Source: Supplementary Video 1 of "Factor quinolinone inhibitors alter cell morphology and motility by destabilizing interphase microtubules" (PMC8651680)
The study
FQI1 is a small-molecule inhibitor of the transcription factor LSF (TFCP2), studied as a possible anti-cancer compound. The authors ask what it does to the shape, cytoskeleton and movement of non-cancer human cells in interphase, using two telomerase-immortalized lines.

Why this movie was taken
It is the vehicle control (0.01% DMSO, no FQI1) for a matching movie of cells given 4 µM FQI1. The cells are FH-B, a human fetal hepatocyte line, unsynchronized as far as the paper says, grown sparsely in a dish and stained live with CellBrite Steady Membrane dye (shown in grey; it labels cell membranes and so outlines each cell). DMSO was added through a syringe and imaging began immediately, at 37 °C and 5% CO2 with a 20x objective. Single panel; one frame every 30 s for 30 min; printed clock in minutes:seconds. The asterisk marks a cell shown in a figure of the paper. Scale bar 50 µm.

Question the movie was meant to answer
How do the shape, spread area and protrusions of FH-B cells behave over 30 min after adding vehicle alone, as a baseline for comparison with the drug?

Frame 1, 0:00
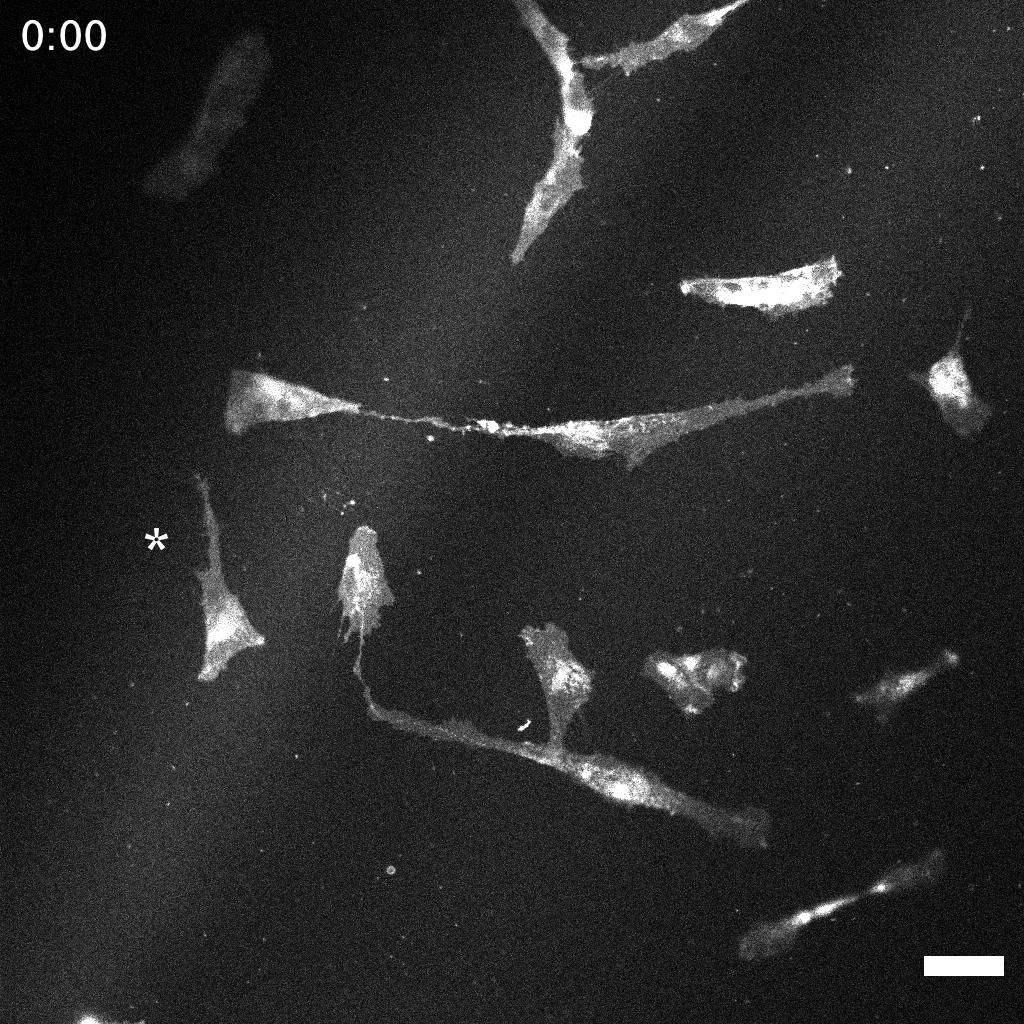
These FH-B cells are adherent and sparsely plated, so each one sets its own shape through a balance of forces. Actin polymerization generally pushes the membrane out at protrusions, integrin adhesions grip the dish, actomyosin contraction pulls the body in and retracts the rear, and microtubules support long processes. CellBrite labels only the membrane, so the outlines report the result of that balance, not the cytoskeleton itself. Vehicle should leave it undisturbed; this run establishes how much cells reshape on their own, so that any loss of spread area or protrusions under FQI1 can be judged.

At time zero the cells are attached, spread and mostly elongated or polarized, with none clearly rounded up. The asterisked cell has a triangular body with pointed corners and one long, thin process. Several others carry broad, ragged-edged ends that are probably lamellipodia, while thin strands join some neighbours; these could be retraction fibres, trailing tails or remnants of division, and a still cannot say which. The bright, wedge-shaped cell in the close-up has a narrow end opposite a wide, spiky one, suggesting a rear and a front. Patchy signal inside many cells probably reflects internalized dye or thicker, folded membrane. Which edges are advancing is not yet known.

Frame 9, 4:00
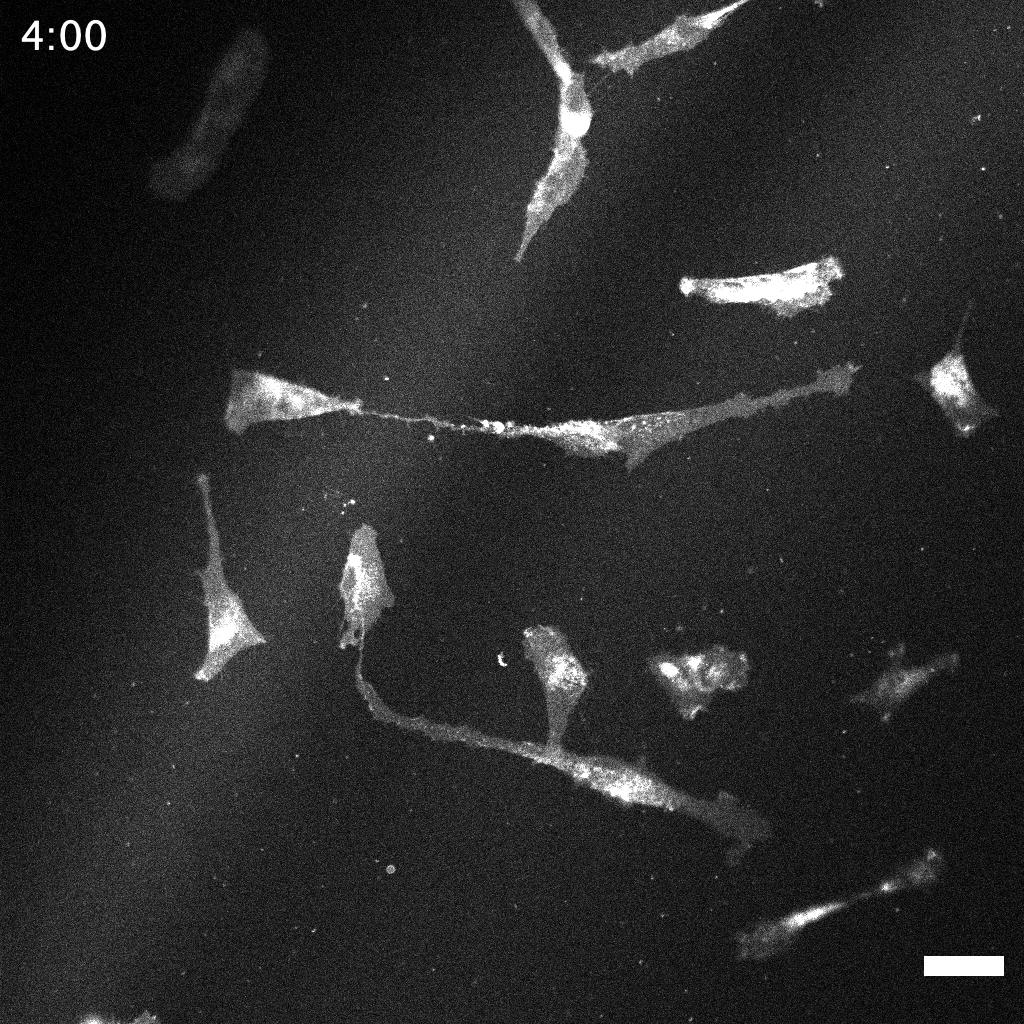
In the first four minutes, these vehicle-treated cells remodel mainly at their edges, while their bodies stay put and well spread. Local actin assembly and retraction probably reshape the thin margins, while longer-lived adhesions hold each cell in place.

The far end of the long lower cell, away from its strand, opens from a blunt end into a broader, lobed one, consistent with lamellipodial growth. At its other end, the process thickens further along the strand and its sharp kink smooths into a curve, suggesting that cytoplasm or membrane moved in as tension shifted. Beside the asterisked cell, the neighbour's separate spikes give way to a loop-like lobe, perhaps as membrane filled in between them. The small spindle-shaped cell near the right edge becomes star-shaped by pushing out side projections. Loss is visible too: in the upper group, one cell's tip pulls slightly back from its neighbour.

The asterisked cell keeps its triangular body and long process, with a slightly rounder tip. There is no general collapse.

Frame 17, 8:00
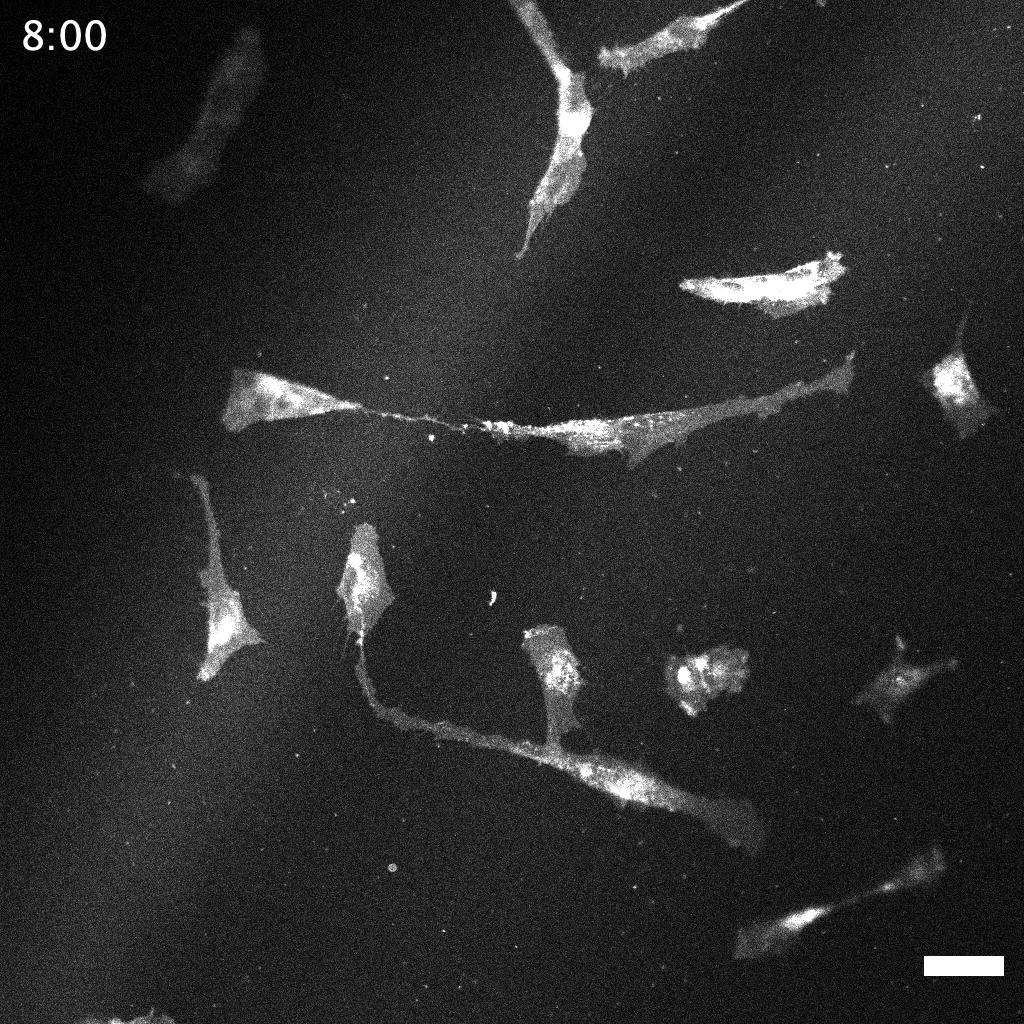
The vehicle-treated cells keep turning over their edges, with gains in one place offset by losses in another, while bodies and long processes stay anchored. The cell joined by its base to the lower long cell shows this fastest: a bright membrane line along its free end changes shape within 30 to 60 seconds, consistent with ruffling, probably actin-driven folding of a lamellipodium. Near its base, the same cell spreads a small side flap.

In the lower long cell, membrane spreads along the strand to within a few micrometres of the neighbouring body, so most of the strand becomes a broader process. At its other end the lobes merge into a smoother paddle that reaches slightly less far, so that earlier opening was not sustained outgrowth. The long central cell's ragged tip narrows and redirects into an angled end with a fine spike. The compact, patchy cell draws in one corner, rounds up and loses about a tenth of its outlined area, probably through local adhesion release and contraction.

The asterisked cell keeps its shape and adds a faint, thin extension at its process tip. Its neighbour's loop has closed up, leaving fine fibres.

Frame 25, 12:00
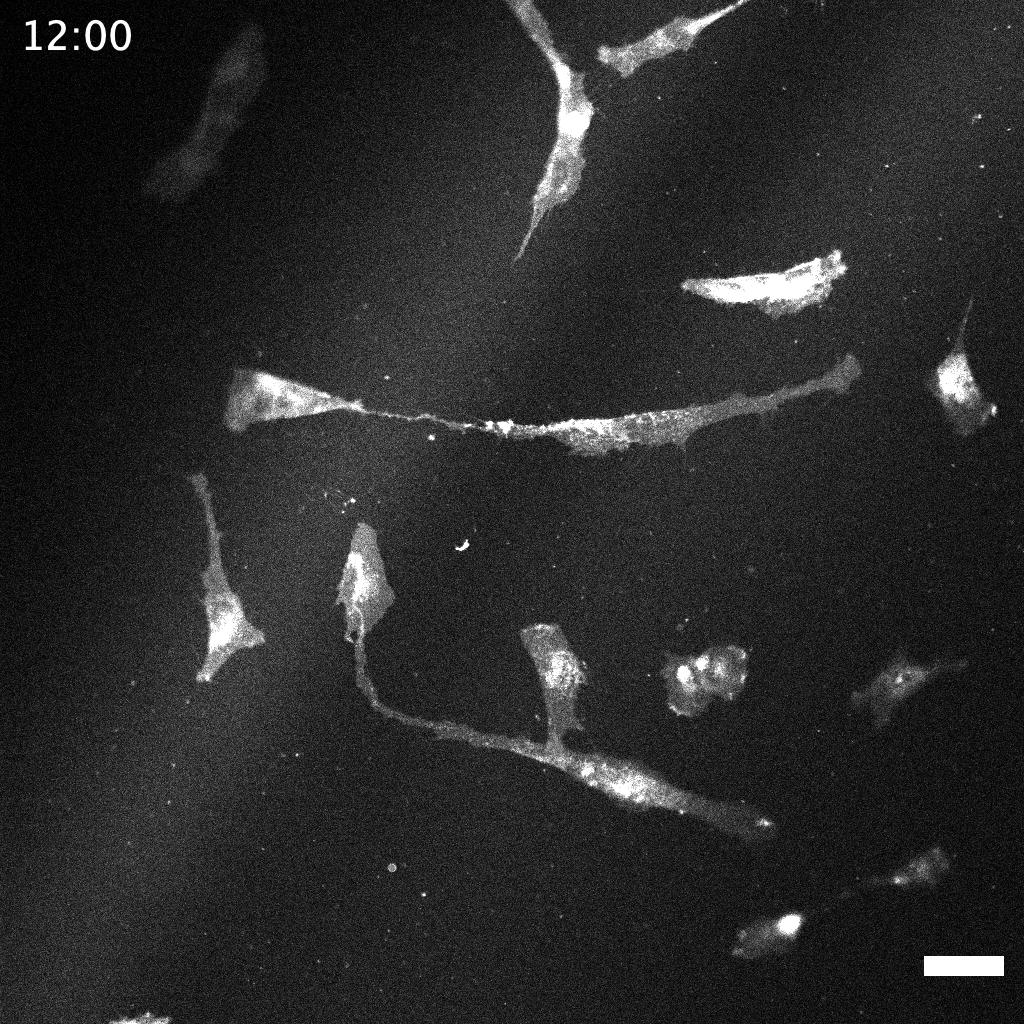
Contraction now stands out alongside ruffling, but in single cells rather than across the dish. The clearest case is the dumbbell-shaped pair of bodies near the scale bar: the elongated bright mass in the lower body shortens from about 26 to 17 µm, mostly between 8:00 and 9:30, and widens as it does so. The bridge thins to a faint thread carrying one small bead. Local actomyosin contraction probably draws cytoplasm and membrane out of the bridge; whether this is one cell pulling in a process or two daughters separating, with the bead as a midbody, is unclear, and no break is seen.

The lower long cell does the opposite at its strand, where spreading membrane reaches the neighbouring body and covers the strand along its whole length. Its far paddle meanwhile narrows into a blunt tip with a bright spot, redirecting rather than collapsing. The long central cell exchanges its spike for a rounded lobe and draws in a flank projection. The compact cell stays lobed, with shifting bright margins consistent with ruffling. The star-shaped cell loses its upper projection.

The asterisked cell keeps its triangular body and process; its faint tip extension is gone, so that outgrowth was transient.

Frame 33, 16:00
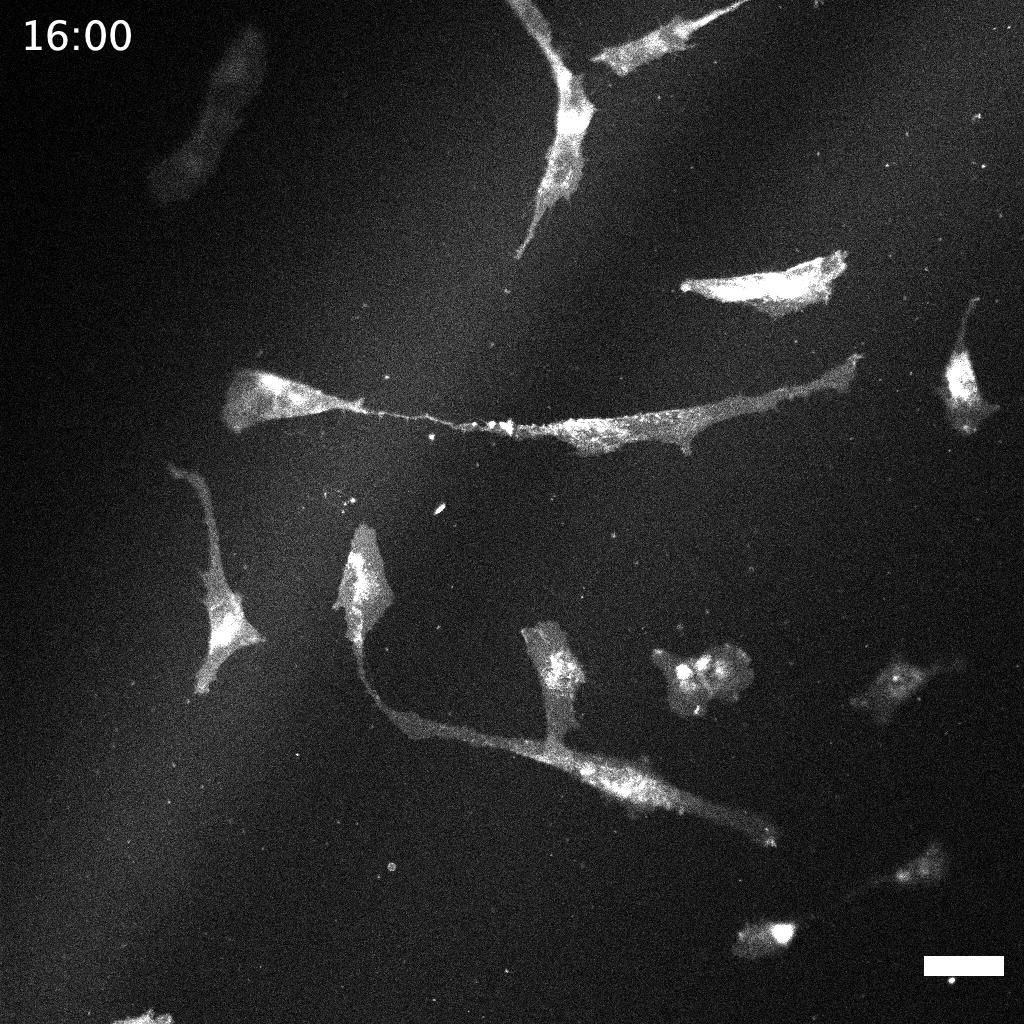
The vehicle-treated cells now show renewed outgrowth, and the asterisked cell joins in. Its long process gains roughly 12 µm as a thin, hooked tip that turns away from the process, while its lower corner lengthens; probably local actin assembly pushes out membrane while adhesions hold the body still. Unlike its earlier faint extension, this one builds over several minutes.

The compact cell, which had been rounding, pushes one corner back out into a pointed projection by about 14:00 and keeps it, regaining its starting area, so that contraction was reversible. The small bright cell with a single thin tail, beside the wedge-shaped cell, goes the other way: it draws in one flank and loses roughly a tenth of its area while its tail stays attached, consistent with local contraction.

The lower long cell's tip squares off, then tapers to a bright point. Its strand thins again near the neighbour, losing the broad membrane that had covered it, while a small web spreads at the bend; this first advance was therefore temporary. The central cell sharpens its rounded lobe into a spike and regrows a flank projection. In the dumbbell pair, the lower body remains compact, and the bridge persists as a faint beaded thread.

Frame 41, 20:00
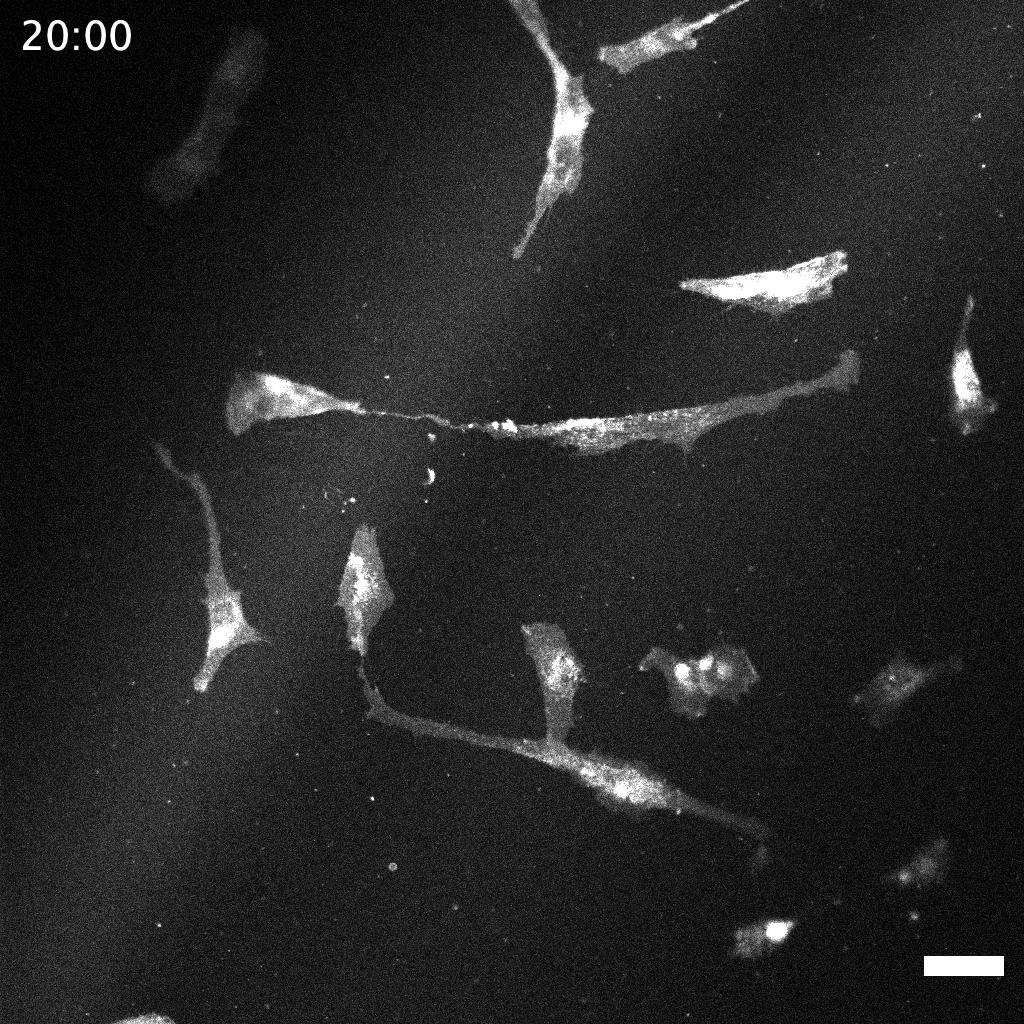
The vehicle-treated cells are still sending out protrusions, and membrane travels along an existing strand for a second time. In the lower long cell, the web at the bend advances roughly 20 µm toward the neighbouring body, so the wide process lengthens as the thin strand ahead of it shortens. Actin-driven spreading probably uses the strand as an adhesive track, although tension feeding cytoplasm into it could contribute. At this cell's opposite end, the process has thinned to little more than half its width at 12:00; its bright point fades and a faint extension turns sharply aside, so growth has changed direction.

The asterisked cell's long process advances by roughly another 15 µm and its hook straightens, confirming sustained outgrowth; its lower corner merely becomes blunter. The long central cell opens its spike into a small fan, consistent with filopodium-like growth giving way to a lamellipodium. The compact cell lengthens its regained projection, the bright wedge-shaped cell stays put, and the tailed cell beside it narrows further.

In the dumbbell pair, a gap appears in the visible bridge between the bead and the upper body, but it is too faint to prove a break.

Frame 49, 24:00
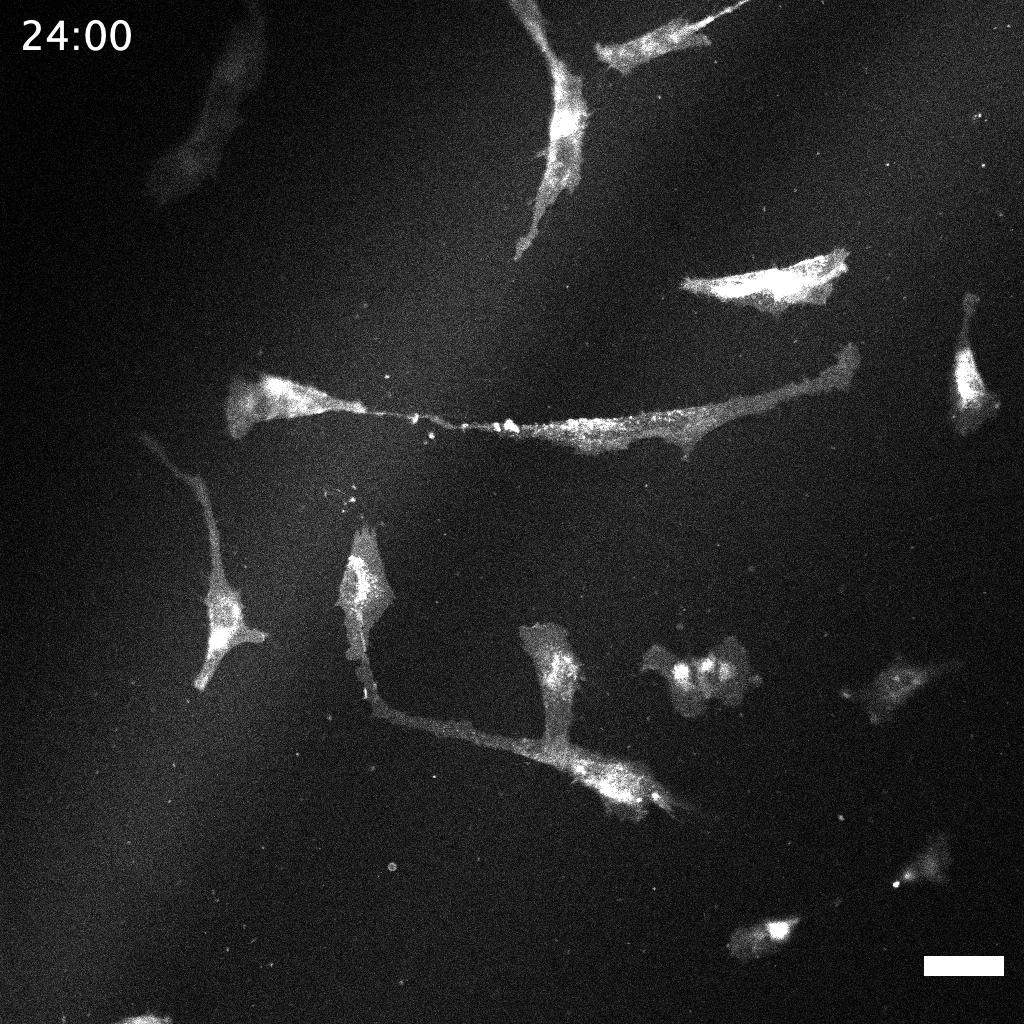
The lower long cell abruptly loses one end while its opposite end keeps advancing, a pattern consistent with rear release in a polarizing cell. The process away from its strand, already thinned to about 9 µm, gathers a bright spot at 22:30, then shortens by roughly 60 µm, about 50 µm of it within the next 30 seconds, leaving a blunt end with fine spikes that are probably retraction fibres. Adhesions probably gave way under actomyosin and elastic tension; lost membrane there is faster than the edge remodelling seen so far. This is a large retraction without drug, so one such event under FQI1 would not by itself implicate the compound.

At the other end, the web comes close to the neighbour by 22:00, while the neighbour's lower tip extends to meet it, but a narrow neck remains until after the retraction. Only by about 24:00 does a wide band replace it. Membrane dye cannot distinguish overlap from continuity.

The asterisked cell's long process grows about 6 µm more, then stops by about 22:00, and its side spike broadens into a blunt projection. The dumbbell pair's bridge remains interrupted on its upper side, strengthening but not proving separation. Elsewhere cells stay spread.

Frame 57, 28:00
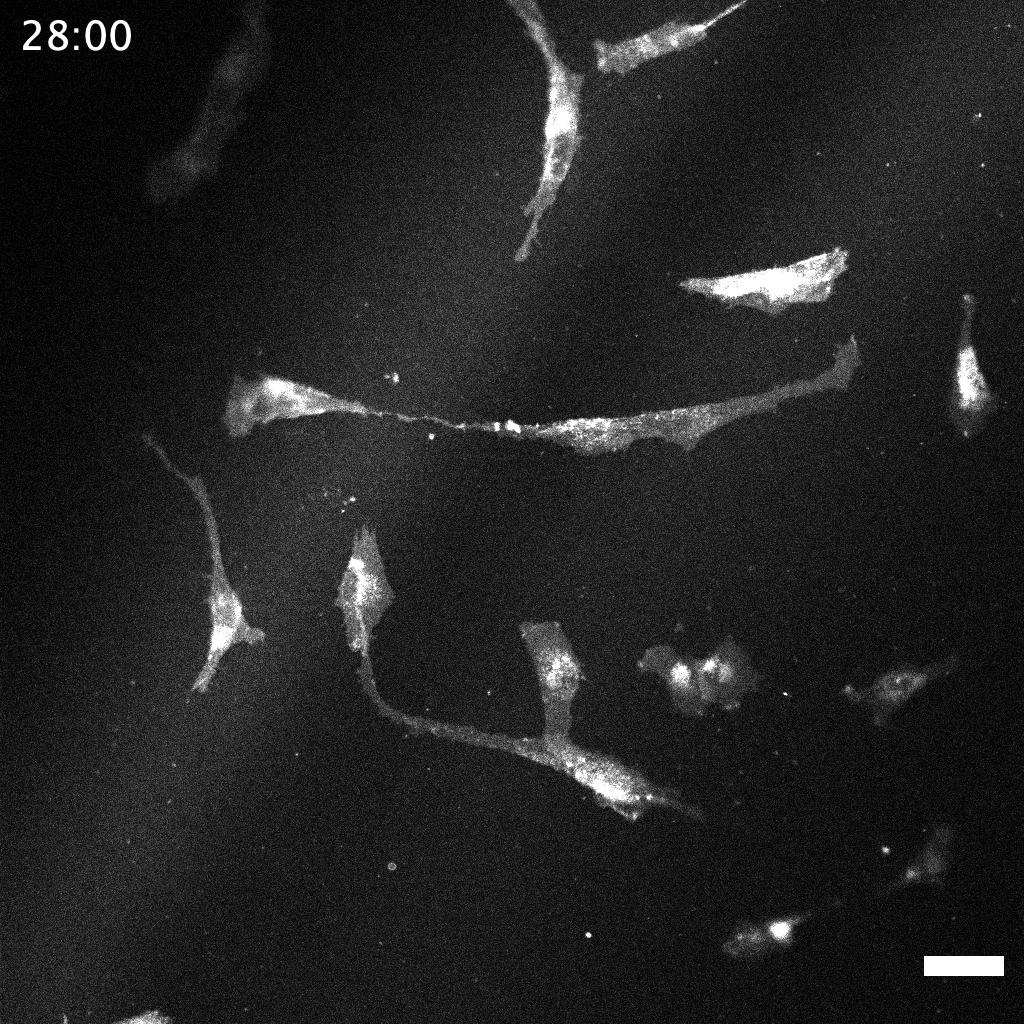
The cell edges keep remodelling, but the lower long cell now partly rebuilds the end it lost. The fine spikes at its retracted end give way to one narrow, tapered process, probably as actin-driven protrusion and membrane fill in along retraction fibres still attached to the dish. That recovers only a fraction of the lost length. Toward its neighbour, the sharp bend relaxes into a smooth curve and the ragged side webs narrow. Probably adhesions at the corner let go, leaving tension to round the bend.

In the upper cell, the tapering end thins from its flanks, leaving a side spur, while the tip stays in place; side margins probably retract while distal adhesions hold. The long central cell turns its end fan sideways into a spiky edge and blunts its flank spike.

The asterisked cell's long process neither grows nor shrinks: it holds the length it had reached by about 22:00, so its outgrowth remains paused rather than reversed; its lower corner becomes more ragged. There is still no dish-wide rounding in vehicle.

